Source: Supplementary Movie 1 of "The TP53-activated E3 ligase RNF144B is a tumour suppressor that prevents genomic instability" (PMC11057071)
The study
The authors reduce or remove RNF144B, whose gene can be switched on by TP53, in mouse and human cells carrying oncogenes, and test what this does to growth, DNA repair, cell division and drug response. Control cells and TP53-deficient cells are used for comparison.

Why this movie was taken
It is part of the live imaging of cell division. The cells are mouse embryonic fibroblasts expressing E1A and HRas G12V, with an shRNA against Rnf144b (probably line MEF 1.01, used for the matching figure). They were held in G2 with the CDK1 inhibitor RO-3306 (15 µM, 18 h), then released by changing the medium. DNA is stained with siR-Hoechst, shown in white on black; no other marker is shown. Single panel, confocal; the methods give one image every 4 min. No clock or scale bar is visible in the frames supplied.

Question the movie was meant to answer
How do the DNA and nuclei of RNF144B-knockdown cells behave over time after release from the G2 arrest?

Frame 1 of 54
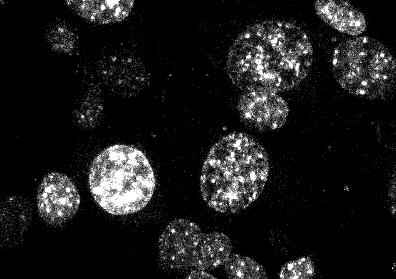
These are mouse fibroblasts driven to proliferate by E1A and HRas G12V and depleted of RNF144B, a ubiquitin ligase. RO-3306 has held them at the G2/M border by blocking CDK1, the kinase that, with cyclin B, drives chromosome condensation, nuclear envelope breakdown and spindle assembly. Washing the inhibitor out normally lets CDK1 activity rise within minutes, so G2 cells enter mitosis roughly together, align their chromosomes and split them evenly between two daughters. The movie asks whether cells short of RNF144B manage this.

At this point the cells are still essentially in interphase: their DNA lies within smooth-edged nuclei, and no metaphase plate or separating chromosome set is visible. The bright dots are chromocentres, the clustered AT-rich pericentromeric repeats of mouse chromosomes, which bind Hoechst dyes strongly. One round nucleus has much brighter, coarser chromatin than its neighbours, so it may be starting to condense in prophase, although high DNA content or dye uptake could also explain it, and saturation hides its structure. Nuclear size varies severalfold in area, and the largest nucleus is possibly polyploid, but a single optical plane cannot measure ploidy. Not every cell need be in G2, and the faint nuclei may simply lie out of focus.

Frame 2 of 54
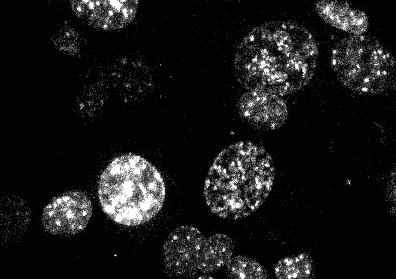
No cell has visibly entered mitosis over this interval, nominally 4 minutes: every nucleus in view keeps a rounded outline, with its chromatin filling the interior, so nuclear envelope breakdown is not evident. This is too early to call a delay, because CDK1-cyclin B must first overcome WEE1/MYT1 inhibition, and the time since washout is not shown.

The brightest nucleus still has a smooth rim, and its dense clumps are only slightly better separated; that fits early prophase but could equally reflect a different optical plane. The central oval nucleus, with discrete chromatin clumps spread throughout and dark gaps between them, is a second possible prophase cell.

The clearest change is mechanical. The small nucleus beside the brightest one has shifted, and its long axis has turned while its chromocentres rearranged. Since nuclei moved by different amounts, stage drift alone does not explain this; probably the cytoskeleton is moving and turning nuclei in motile cells.

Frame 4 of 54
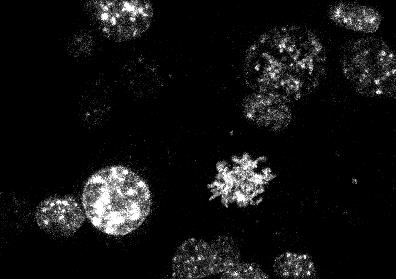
The central cell has entered mitosis. CDK1, freed from RO-3306, has probably driven condensin to compact its chromatin and then dismantled the lamina: the clumps first resolved into separate threads inside an intact oval outline (late prophase), and by the next image the outline was gone. Nuclear envelope breakdown is therefore inferred within one nominal 4-minute step, since no envelope marker is shown.

Its chromosomes now form a compact cluster with arms radiating outward, smaller than the former nucleus, which is prometaphase. Mouse chromosomes are telocentric, so a rosette like this is expected when microtubules hold centromeres inward while chromokinesins push arms out. RNF144B-depleted cells can thus condense chromosomes and begin congression; whether they segregate accurately is still open.

The brightest nucleus keeps its smooth rim and blocky clumps without forming threads, which weakens my earlier prophase reading. It has moved up against its small neighbour. The other nuclei remain outside overt mitosis, so entry is not tightly synchronous here.

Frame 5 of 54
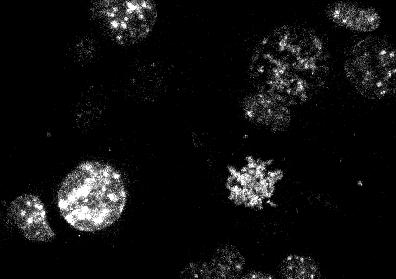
The dividing cell is still in prometaphase. Its chromosomes have drawn into a somewhat tighter cluster, with arms still projecting all around and no metaphase plate. This fits kinetochores capturing microtubules and being pulled toward a forming spindle, although rotation of the cluster or a shift in focal plane could also narrow it. One small piece at the edge may be a chromosome not yet gathered in. A single nominal 4-minute step in prometaphase is ordinary, so it says nothing yet about a knockdown defect.

The brightest nucleus has moved toward its small neighbour by about a third of its own diameter, far more than most nuclei. The neighbour has been displaced and reshaped, its near side now flattened to slightly concave and drawn into a point. Probably the brighter cell is pressing on it, with unlabelled cytoplasm filling the dark gap, and the softer nucleus yields. The bright nucleus stays round, its clumps rearranged but not resolved into chromosomes, so it has not visibly progressed toward mitosis.

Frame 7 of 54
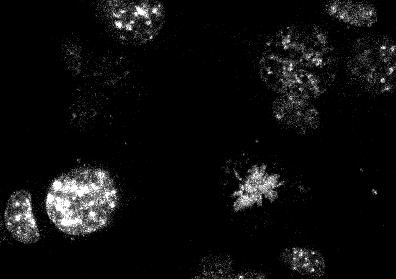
The dividing cell is beginning to organise its chromosomes into a plate. The rosette tightened first, and by now it has narrowed across one diagonal and lengthened along the other, with arms still splayed from both faces. Probably a bipolar spindle is forming across the narrow axis, with opposing kinetochore pulls and polar ejection forces drawing centromeres to its middle, although rotation of the cluster could give the same outline. Congression is incomplete: a thin piece lies just off the main mass and the edges are ragged. Faint signal on either side could be out-of-plane chromosomes, but similar patches lay farther out before, so neighbouring material is as likely. About 12 nominal minutes in prometaphase is still ordinary.

The bright nucleus keeps advancing, and its dense bands turn together, so the whole nucleus is rotating, probably through cytoskeletal drag. Its neighbour retreats at an almost constant gap, now squeezed into a crescent, which supports cytoplasm pressing between them. The bright nucleus stays round, with no sign of envelope breakdown.

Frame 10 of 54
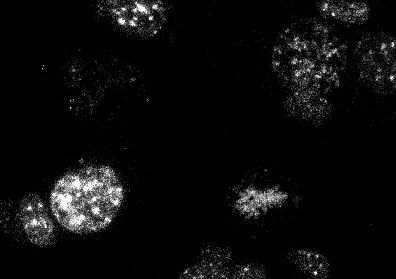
The dividing cell is approaching metaphase: its splayed chromosomes have drawn into a narrower, more continuous plate, now nearly edge-on. This supports a bipolar spindle balancing the pulls on sister kinetochores. The plate has also turned by roughly 30 degrees, probably with the spindle as cortical dynein pulls on its astral microtubules, though rolling of the rounded cell would look similar. The thin outlying piece is no longer separate, so it has either congressed or left the focal plane. One end of the plate remains thick and ragged, and faint signal persists beyond the other, so full alignment is unproven. No sister separation is visible. About 24 nominal minutes after the cluster first appeared, this is not clearly a delay.

The bright nucleus has stopped advancing and edged back. Its neighbour followed faster, narrowing the gap, and relaxed from a crescent to an oval, so its deformation was reversible. The bright nucleus remains round with separate clumps, still without mitotic chromosomes.

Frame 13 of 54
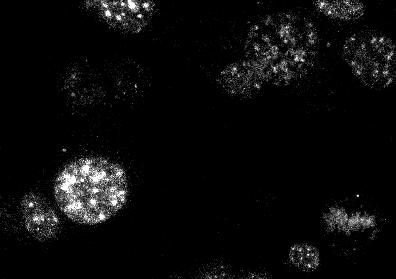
The dividing cell has been carried bodily past its neighbours with its chromosome plate intact. Most of the move, more than a plate length, falls within one nominal 4-minute step. The bright nucleus barely moved, so this is not stage drift. Mitotic cells round up and loosen their adhesions, so neighbours or retraction fibres can probably pull or push them easily. A small DNA-dye dot travels on one side of the plate; it could be a DNA fragment or trapped dye.

The plate now shows a notch and a faint piece off one end. A similar piece followed it earlier, so that signal probably belongs to this cell, making the neighbouring-material reading less likely. No sister separation is visible about 36 nominal minutes after the cluster appeared, consistent with an active spindle checkpoint but not proof of delay.

The smaller nucleus beside the largest one, if the same, has swung around it, perhaps because they share a cell. The bright nucleus remains in interphase.

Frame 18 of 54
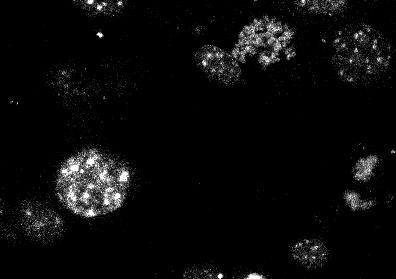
The first dividing cell has entered anaphase. Its plate held through three more nominal 4-minute steps, then split into two parallel chromosome sets within one step, so the checkpoint was satisfied and APC/C-CDC20 probably triggered separase to cut cohesin. That is about 52 nominal minutes after the cluster appeared, perhaps slow, but no control is shown. Each set has since shortened and compacted while the gap between them barely changed, and the pair has shifted and tilted. One set is notched with a dim lobe, and faint chromatin lay beside it at the split. This may be the former outlier lagging or misplaced, though a tilted focal plane could mimic it.

The largest nucleus has also entered mitosis: its chromatin condensed into many short rods, then lost its rounded outline and drew inward, signalling prometaphase. Its broad, crowded cluster strengthens the polyploidy guess. Its small neighbour stays in interphase, which weakens my shared-cell idea, because mitotic cytoplasm would normally drive both nuclei into mitosis.

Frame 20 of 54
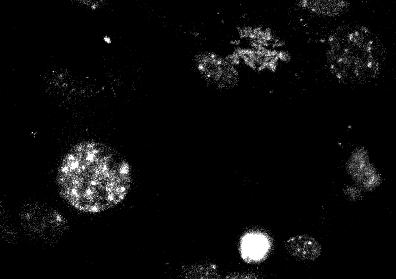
The first cell's two chromosome sets are not drawing farther apart in this plane, as late anaphase normally demands, probably because the cell has rolled. One set broadened within one nominal 4-minute step into a larger, two-lobed mass close to its earlier position. The other shrank to a small, dim piece on the side where its set had been, and now touches its sister. Its fading fits a set tilting out of the focal plane better than two sets rejoining, although misplaced chromatin cannot be excluded. Softer, dimmer chromatin would fit early decondensation, but also defocus.

In the large mitotic cell, the crowded cluster contracted, then abruptly became two ragged, nearly parallel bands with pieces at their sides. Since no single plate preceded this and the bands remain partly connected, I favour spindle forces, perhaps multipolar, rearranging chromosomes over anaphase.

A compact, saturated round body that had been cut off by the field edge has moved fully into view while neighbouring nuclei barely moved. It is probably a loosely attached dead cell with collapsed chromatin, though saturation prevents excluding a mitotic cell.

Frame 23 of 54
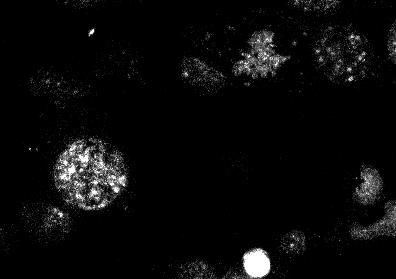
The large mitotic cell probably has a multipolar spindle. Its two chromosome bands did not separate: they stayed bridged, then drew together over two nominal 4-minute steps into one mass with three unequal arms. That rules against anaphase and fits three poles, with chromosomes lining up between each pair, as happens in cells with extra centrosomes. Poles are not labelled, though, and a buckled bipolar plate or a changing focal plane could look similar. Small specks around it may be uncongressed chromosomes.

In the first dividing cell, the two-lobed mass has smoothed into a notched nucleus with blurred chromatin, consistent with telophase decondensation. The dim piece enlarged and moved clear of it, which supports it being the sister nucleus coming back into plane over misplaced chromatin. An elongated mass now lies where it was heading, reaching the field edge. It could be that nucleus stretched, or another cell.

The saturated body vanished for one frame, then returned displaced, which supports a loose dead cell. The bright nucleus remains in interphase.

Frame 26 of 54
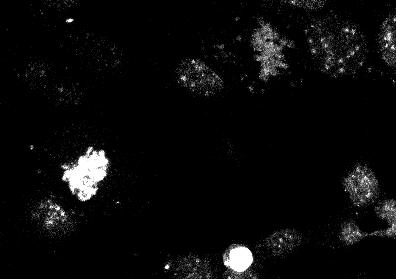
The bright cell has finally entered mitosis, late relative to the others. Its clumps sharpened into coarse threads against a still largely continuous nuclear rim, then collapsed within one nominal 4-minute step into a compact, ragged cluster with projecting arms. CDK1 had probably crossed its activation threshold, so condensin compacted the chromatin and the envelope broke down, freeing chromosomes for capture. Saturation hides their arrangement.

The large mitotic cell's three-armed mass has become one long plate with arms splayed from both faces. This weakens my multipolar reading: either extra poles clustered into two, or the plate was buckled or tilted. Specks persist on both sides, possibly uncongressed chromosomes.

The first division's notched nucleus has rounded and enlarged, fitting envelope reassembly and import-driven swelling. The elongated mass nearby has pinched into lobes joined by a thinning DNA strand. If it is the sister, incompletely resolved chromatin is probably being stretched, giving a misshapen nucleus, but its ancestry is uncertain.

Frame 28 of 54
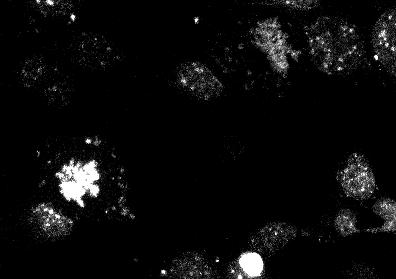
The bright cell remains in prometaphase: its chromosomes have opened from a dense cluster into uneven lobes with deepening clefts and projecting arms. Microtubules are probably pulling chromosome groups in different directions before any plate forms; this stage is too young to call abnormal.

Faint specks have appeared in an arc well away from these chromosomes, with a nearly DNA-free zone between. They are far dimmer than the saturated chromosomes, so I favour dye-containing vesicles at the edge of the rounding cell over scattered chromosomes; in other mitotic cells, membranes and organelles are crowded outside a zone kept clear around the spindle (PMC9066052). That weakens my reading of similar specks around the large mitotic cell as uncongressed chromosomes.

The large cell's plate has swung by roughly 20 degrees without splitting, fitting spindle rotation with sister chromatids still held together. One end is broad, and a piece juts from its side, so alignment looks incomplete at least 40 nominal minutes into mitosis.

The lobed mass keeps its thin DNA strand, so its lobes have not separated.

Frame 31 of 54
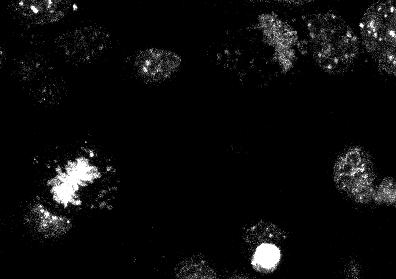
The bright cell is now congressing its chromosomes: its separate lobes have merged step by step into one thick, diagonal plate with arms splayed from both faces. Opposing microtubule pulls have probably built a largely bipolar spindle, so the earlier clefts look transient. Its interphase neighbour is indented on the facing side, consistent with pressure from the rounded mitotic cell.

The large cell still holds its sister chromatids together at least 52 nominal minutes into mitosis. The jutting piece has faded against the plate, through congression or a focal change, so a sustained checkpoint signal remains possible but unproven.

The lobed mass did not separate cleanly. Its smaller lobe moved up against the first division's rounded nucleus, briefly enclosing a DNA-free hole with the other lobe, and the strand then disappeared. If these are sisters, they may be coming back together after failed cytokinesis, but overlap is equally possible without a membrane marker. A dark, rimmed area in the rounded nucleus could be a re-forming nucleolus.

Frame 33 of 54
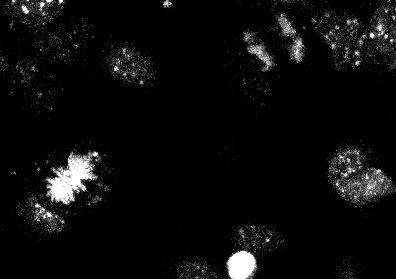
The large mitotic cell has entered anaphase. Its long plate became two parallel chromosome sets within one nominal 4-minute step, and the clear gap between them then widened modestly, so APC/C-CDC20 had probably activated separase and sister chromatids are being drawn to opposite poles. Three masses appeared at first, but two of them came nearly into line as one set, which supports a bipolar spindle and further weakens my multipolar reading. That set remains interrupted and the other is notched, perhaps reflecting uneven chromosome groups or the optical plane. No bridge is visible. Onset came about 56 nominal minutes after mitosis was first evident, perhaps slow.

The bright cell still holds its sisters together about 28 nominal minutes after apparent envelope breakdown. Its plate has narrowed at the middle into two lobes, possibly a tilted ring or incomplete congression.

The first division's rounded nucleus and the mass beside it now overlap further, yet a dark cleft partly divides them, so contact or overlap is better supported than nuclear fusion. Failed cytokinesis remains unproven.

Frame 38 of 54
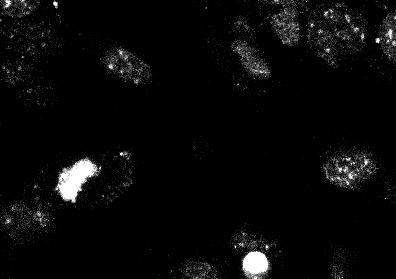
The large cell has gone on to telophase. Its two chromosome sets stayed apart with no visible bridge, moved modestly farther apart, then broadened and blurred into two nuclei about 20 nominal minutes after anaphase. Falling CDK1 activity and phosphatases are probably letting chromatin decondense and envelopes re-form. A dim patch persists beyond one end of one nucleus; it could be misplaced chromatin or a lobe out of plane.

The bright cell still has no resolved sister separation about 48 nominal minutes after envelope breakdown. Its ragged mass has narrowed, abruptly in the last step, into a smooth, curved plate, fitting tighter alignment, though an anaphase set with its sister out of plane is possible. The dark zone on its concave side has widened as the specks moved outward, perhaps through spindle movement or cell elongation.

The first division's rounded nucleus and its neighbour have now slid fully apart. This argues for overlap or contact rather than fusion. The rounded nucleus leaves at about the size it had before they touched, so the small lobe probably rejoined the neighbour it had been strung to instead of being added here. If that neighbour is the sister, its bridged lobes came back together, while the two daughters stayed separate. This weakens my failed-cytokinesis idea, though without a membrane marker a shared cytoplasm remains possible.

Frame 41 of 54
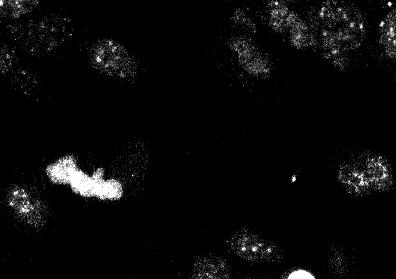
The bright cell has lost its orderly plate without any visible separation of sister chromosomes. The plate turned by about 70 degrees over three nominal 4-minute steps, bent at one end, then lengthened into a thick, continuous mass with rounded lobes and a side projection. Its edges have softened and its signal is less saturated, so chromatin may be starting to decondense, about an hour after envelope breakdown. The chromatin in this plane now covers about 60% more area than the smooth plate did, through loosening or because part of it had been out of plane. I favour an abnormal exit: either slippage, as cyclin B falls without segregation, or anaphase blocked by heavily bridged chromatin. Tilt could still superimpose two sets, and loosening of a plate during prolonged arrest is also possible. The smooth plate I read as tighter alignment was therefore not a stable metaphase, or was one anaphase set seen alone.

The large cell's daughters keep decondensing, and one has become elongated and notched. The dim patch beyond the other persists apart from it, which strengthens misplaced chromatin, possibly a micronucleus, though a connected lobe out of plane remains possible.

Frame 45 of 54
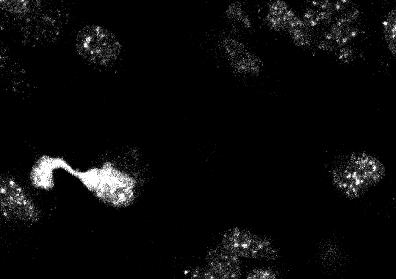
The bright cell is now pulling its chromatin into two unequal masses without freeing them from each other. Over four nominal 4-minute steps, the thick mass narrowed at one point into a neck, then stretched into a thin, unbroken DNA bridge as the lobes moved apart. The larger lobe swelled to about twice the area of the smaller, absorbed the side projection and now shows chromocentre-like spots in softer chromatin, so it is probably decondensing and rebuilding an envelope about 76 nominal minutes after envelope breakdown. The smaller lobe bent into a hook, probably under traction through the bridge.

This favours a failed, bridged anaphase over simple slippage, although a cleavage furrow or spreading cell could also constrict a slipped nucleus. Catenated or fused chromosomes could form such a bridge. So could the label: in human cell lines, light on siR-Hoechst-stained chromosomes entangles them into heavy anaphase bridges that obstruct cytokinesis (PMC10509460), and this is the most strongly stained cell here. Unequal lobes suggest uneven DNA partition, though one plane cannot prove it. Without a membrane marker, cytokinesis is unknown, so this could become two aneuploid daughters or one cell with a dumbbell-shaped nucleus.

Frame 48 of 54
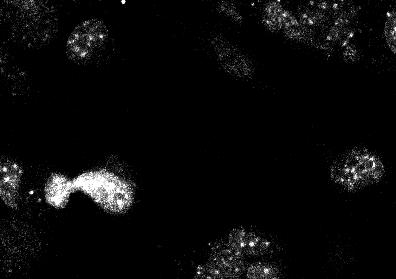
The bright cell's two chromatin masses are being drawn back together instead of partitioned. Their bridge first straightened, then shortened as the smaller lobe moved inward and unbent, and in the last nominal 4-minute step the thin strand gave way to a broad neck. The bridge never visibly broke. Probably spindle or cortical pulling has ended and the stretched chromatin is recoiling, or a furrow blocked by trapped DNA is regressing; in other cells, Aurora B delays abscission around such bridges. A change in focal plane could also thicken the neck.

Meanwhile the larger lobe has softened further, with a dark ring around a bright spot that resembles a nucleolus re-forming beside a chromocentre. This supports mitotic exit about 88 nominal minutes after envelope breakdown. One cell with a dumbbell-shaped, probably near-doubled nucleus now looks likelier than two aneuploid daughters, though membranes are unseen.

Small dots beside the smaller lobe could be stray DNA or dye-filled vesicles.

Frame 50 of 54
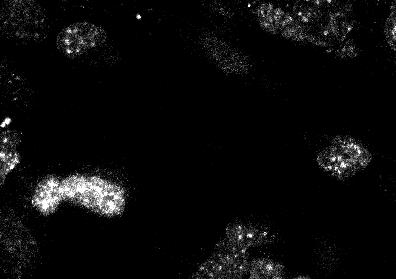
The bright cell keeps its two lobes joined by a neck that has thickened, instead of partitioning them. Most of the widening came in the first nominal 4-minute step; the neck now reaches roughly 70% of the smaller lobe's width, leaving a notch and a deep concavity. The ends did not draw closer, so elastic recoil no longer explains the widening well; swelling of decondensing chromatin fits better, although a shift in focal plane could contribute. Both lobes are now less saturated and more granular, with chromocentre-like spots, so mitotic exit is probably proceeding throughout the mass about 96 nominal minutes after envelope breakdown.

In other cells, BAF cross-bridges chromosomes so that one envelope can form around a single chromatin mass (PMC11835388). That would probably yield a single misshapen nucleus with near-doubled DNA here, though envelope and membranes are unseen.

The small dots, if the same ones, have left the lobe and moved along the neighbouring nucleus, favouring mobile vesicles or debris over stray chromosomes.

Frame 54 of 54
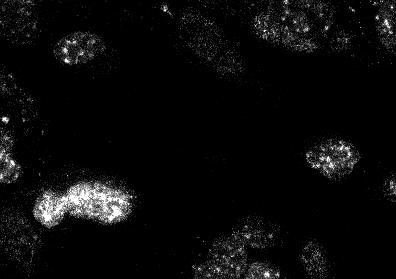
The bright cell ends the movie with its DNA in one bilobed, apparently interphase nucleus, about 112 nominal minutes after envelope breakdown. The larger lobe has broadened and partly straightened, filling much of its concavity, which fits import-driven swelling and continued decondensation. A chromocentre-like spot near each end holds its place, suggesting settled chromatin. The neck's width fluctuates from frame to frame without breaking or disappearing, so a constriction persists. Lamina assembled around the bridge, residual cortical tension or small focal changes could all explain it.

One cell with near-doubled DNA remains likeliest, but without a membrane marker, bridged daughters awaiting abscission cannot be excluded. The small dots come and go too abruptly to track, so their origin stays open.

The dim patch beside one of the large cell's daughters has become continuous with a single, long, pale nucleus. That makes a lobe partly out of plane likelier than a micronucleus.

Overall, these RNF144B-depleted cells can enter mitosis, and two of them separated their chromosomes in anaphase while a third failed to. With few cells and no control, this movie alone cannot attribute that failure to the knockdown.

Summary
After RO-3306 washout, CDK1-cyclin B can condense chromosomes and break down the envelope; once chromosomes attach to the spindle, APC/C normally triggers their separation and mitotic exit. Times here are nominal, counted from frame 1, because the time since washout is unknown. The knockdown cells entered mitosis unevenly: three did so by about 12, 68 and 100 min, while many nuclei stayed in interphase. The first cell formed a plate by 36 min and split it at about 64 min. One daughter rebuilt a compact nucleus; its probable sister was strung into lobes joined by a DNA strand at about 92–112 min, and these seem to have rejoined before the two nuclei slid apart by 148 min. The largest cell passed through a crowded, three-armed arrangement, resolved it into one plate by 100 min, entered anaphase at about 124–128 min and rebuilt two nuclei by 148 min. The brightest cell lost its plate by 160 min, pulled its chromatin into unequal, bridged lobes by 176 min, then decondensed. It ended at 212 min with one bilobed, apparently interphase chromatin mass. Multipolarity, membrane fate and ploidy remain inferences.

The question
Partly. RNF144B-knockdown cells can condense chromosomes, congress them and enter anaphase: frames 4–18 show this in the first cell, and frames 18–38 show it through to two nuclei in the largest. The brightest cell instead exits mitosis without resolving its DNA: its plate is lost by frame 41, an unbroken bridge stretches by frame 45, and a bilobed nucleus remains at frame 54. That supports failed segregation, probably with failed cytokinesis, but no membrane is labelled. The 52–56 min before anaphase is not clearly a delay: five cells in the paper's other movies took about 32–86 min if filmed at the same interval. Those movies show RNF144B- or TP53-knockdown cells, chosen for multipolar, lagging or bridged divisions, so none is a normal control. Three cells in one plane cannot show how often failure occurs or that the knockdown causes it.

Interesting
1. The bridged lobes of the brightest cell were drawn back together as the bridge thickened (frames 45–50), and a neck persisted. The first cell's probable sister nucleus may have done the same (frames 24–37). Trapped chromatin may block the furrow and leave one near-tetraploid cell. Confidence is moderate for the brightest cell, low for the other. Membrane and lamin reporters in z-stacks, with staining for PICH and telomeres, would test this and the bridge's origin.

2. The cell that failed was the most strongly stained from frame 1 and entered mitosis last. High DNA content could burden segregation, but the label itself is a serious rival. In human cell lines, siR-Hoechst delays cells in G2 (PMC5962532), and with imaging light it causes dose-dependent heavy anaphase bridges that obstruct cytokinesis while mitotic duration stays normal (PMC10509460). The link here rests on one cell, and the dose is not given. Using H2B-mCherry without dye, titrating dye and light, and measuring DNA content after fixation would separate these.

3. Dim specks ring the chromosomes of mitotic cells, with a DNA-poor zone between (frames 26–38). They are probably vesicles outside the spindle's membrane-free zone (PMC9066052), but could be chromosome fragments, which would matter for micronucleus counts. Confidence is low to moderate. Co-imaging H2B and a lysosome marker would distinguish them.

